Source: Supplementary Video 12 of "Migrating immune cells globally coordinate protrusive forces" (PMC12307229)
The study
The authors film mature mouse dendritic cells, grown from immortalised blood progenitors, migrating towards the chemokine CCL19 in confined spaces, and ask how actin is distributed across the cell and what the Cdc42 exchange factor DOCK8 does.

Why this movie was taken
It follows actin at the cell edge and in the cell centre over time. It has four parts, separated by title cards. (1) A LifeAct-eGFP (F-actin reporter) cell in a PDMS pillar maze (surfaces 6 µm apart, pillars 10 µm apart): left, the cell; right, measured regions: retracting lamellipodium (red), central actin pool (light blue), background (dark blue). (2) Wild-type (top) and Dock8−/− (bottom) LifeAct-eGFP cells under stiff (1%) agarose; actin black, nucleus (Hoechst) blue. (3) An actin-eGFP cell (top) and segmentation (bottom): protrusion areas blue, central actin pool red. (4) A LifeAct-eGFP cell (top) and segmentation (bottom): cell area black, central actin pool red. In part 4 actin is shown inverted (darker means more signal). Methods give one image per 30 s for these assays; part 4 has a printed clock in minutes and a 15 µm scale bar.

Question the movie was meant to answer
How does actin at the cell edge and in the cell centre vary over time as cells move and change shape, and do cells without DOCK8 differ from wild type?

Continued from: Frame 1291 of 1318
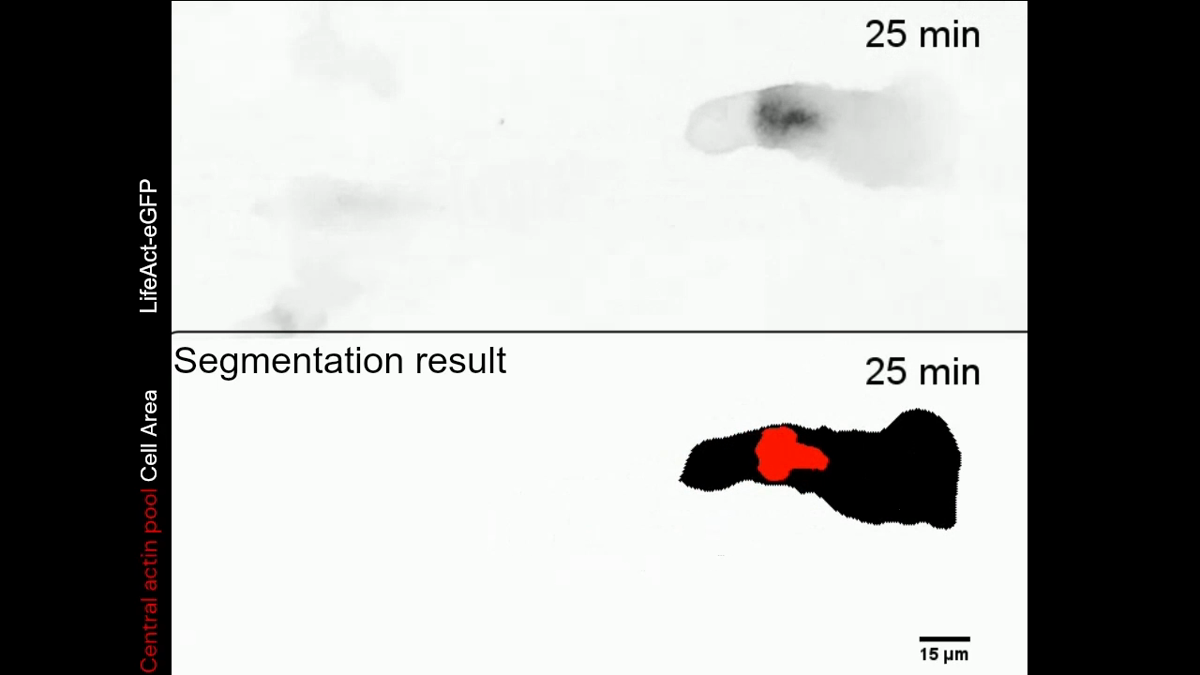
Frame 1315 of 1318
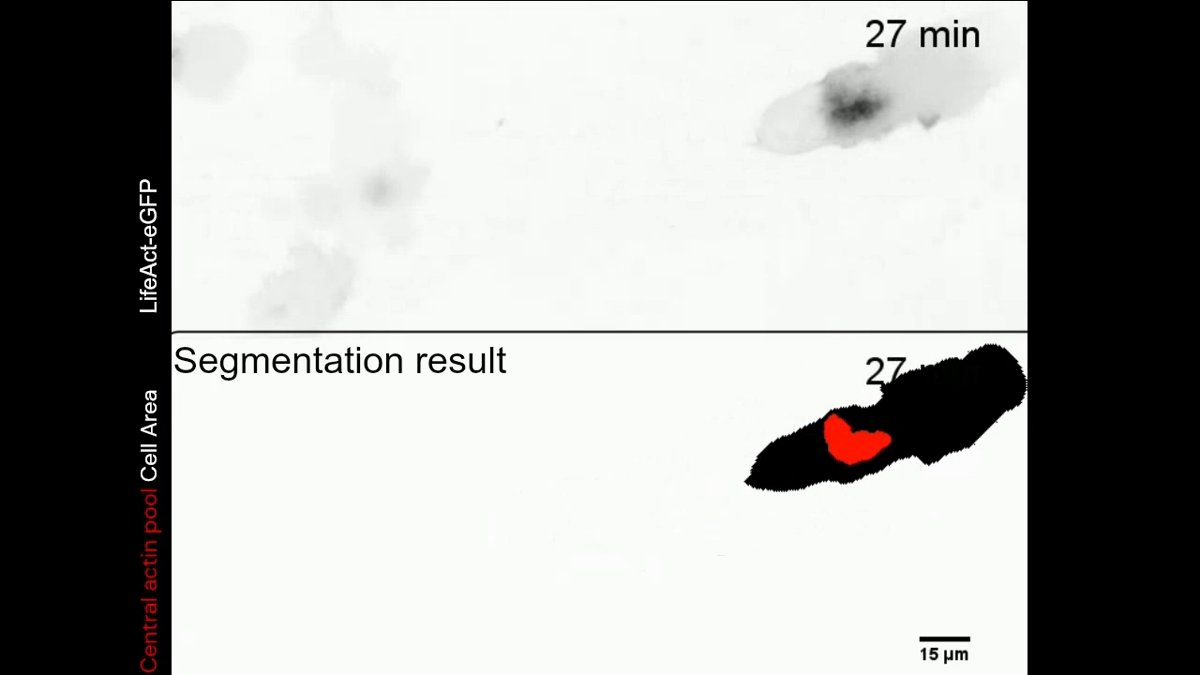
The dendritic cell turns by replacing one side of its front with the other, and its central actin pool follows the new axis ahead of the probable nucleus. The favoured flank swells from 26 min while the opposite corner shrinks to a side lobe. By 27 min this lobe is withdrawn, leaving a small F-actin knob as at earlier forks, which fits local contraction. Rear and pool each advance about 20 µm, faster than before; the front has reached the field edge, so its gain and cell area are now minimum values.

The segmented pool shrinks early, then fluctuates with a partial rise, yet LifeAct keeps a dark, compact core, suggesting condensation more than loss. In this cell, then, the pool persists while lamellipodia come and go, with no strict inverse rhythm; the maze and GFP-actin cells showed clearer opposition.

The lower neighbour's focus fades as a pale sheet becomes visible, but a focal shift could contribute.

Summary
The dendritic cells explore with thin, actin-pale lamellipodia while a dense central actin pool sits in the body, usually just ahead of the nucleus. In other work, Arp2/3 builds such sheets and myosin II withdraws them. The pool probably pushes against confinement: in zebrafish neutrophils, a central actin network built through Cdc42 and WASP pushes surrounding cells apart (PMC12889812). No gel lifting is visible in this movie.

The maze cell withdrew one arm in two steps: F-actin concentrated there by 2 min and again at 5 min as the centre faded, with a brief re-spreading at 3 min, and the centre recovered by 7 to 8 min. Under stiff agarose, the wild-type cell carried its focus for about 150 µm, while most Dock8−/− cells moved without a comparable one. The GFP-actin cell's pool was smallest at 6 to 7 min, large while its front collapsed at 8 to 10 min and compact again as a new front fanned out by 13 to 15 min. The last cell kept its pool for 27 min through forks and collapses (11 to 16 min, 24 to 25 min) and a turn (26 to 27 min), with no strict inverse rhythm.

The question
The movie answers partly. Edge actin changes quickly as lamellipodia form and collapse, while the central pool persists but varies. Their opposition is clear in the maze cell (frames 181 to 283), where edge and centre rise and fall inversely while the cell's mean LifeAct stays steady. It also appears in the GFP-actin cell (793 to 865), as a pool that grows while the front shrinks. In the last cell (985 to 1315) it is inconsistent: the pool is strongest as the front forks at 11 to 12 min, and its LifeAct does not clearly follow cell area. There the segmented pool sometimes grew only because it spread (18 and 24 min), so segmented area is not actin content, and a transfer between pools is not shown.

Wild type and Dock8−/− differ visibly (409 to 640): most mutants lack the focus, and one spreads F-actin through its front. Few cells, unmatched intensities and two late mutants with dense central signal leave the size of the effect open.

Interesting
1. The pool stays ahead of the nucleus even when the cell turns (27 min). It may open space for the nucleus. The position is clear in the wild-type cell, but the nucleus is inferred in the last cell. Nuclear dye, gel-deformation imaging and local Arp2/3 inhibition would test this.

2. Two Dock8−/− nuclei are drawn out at 12 min (frame 559; about 22 by 9 µm, against 19 by 12 µm in the wild type). Without central pushing, the nucleus may be squeezed or stretched more. However, one of them was about 15 by 12 µm before its cell stretched between two arms, and other mutants keep broad nuclei (about 17 by 13 µm), so cell shape alone could explain it. Confidence is low. Measuring three-dimensional nuclear shape and lamin or DNA-damage markers in many cells, at several gel stiffnesses, would test it.

3. Losing lamellipodia repeatedly shrink to actin-rich knobs that vanish within minutes (16 and 25 min; another forms at 27 min, as the movie ends). Contraction probably compacts their actin before recycling. The pattern is clear, the mechanism uncertain, and the last cell's pool shows no clear gain after these losses. Myosin imaging and inhibition, plus photoactivated actin in one lobe, could show whether its subunits reach the centre.

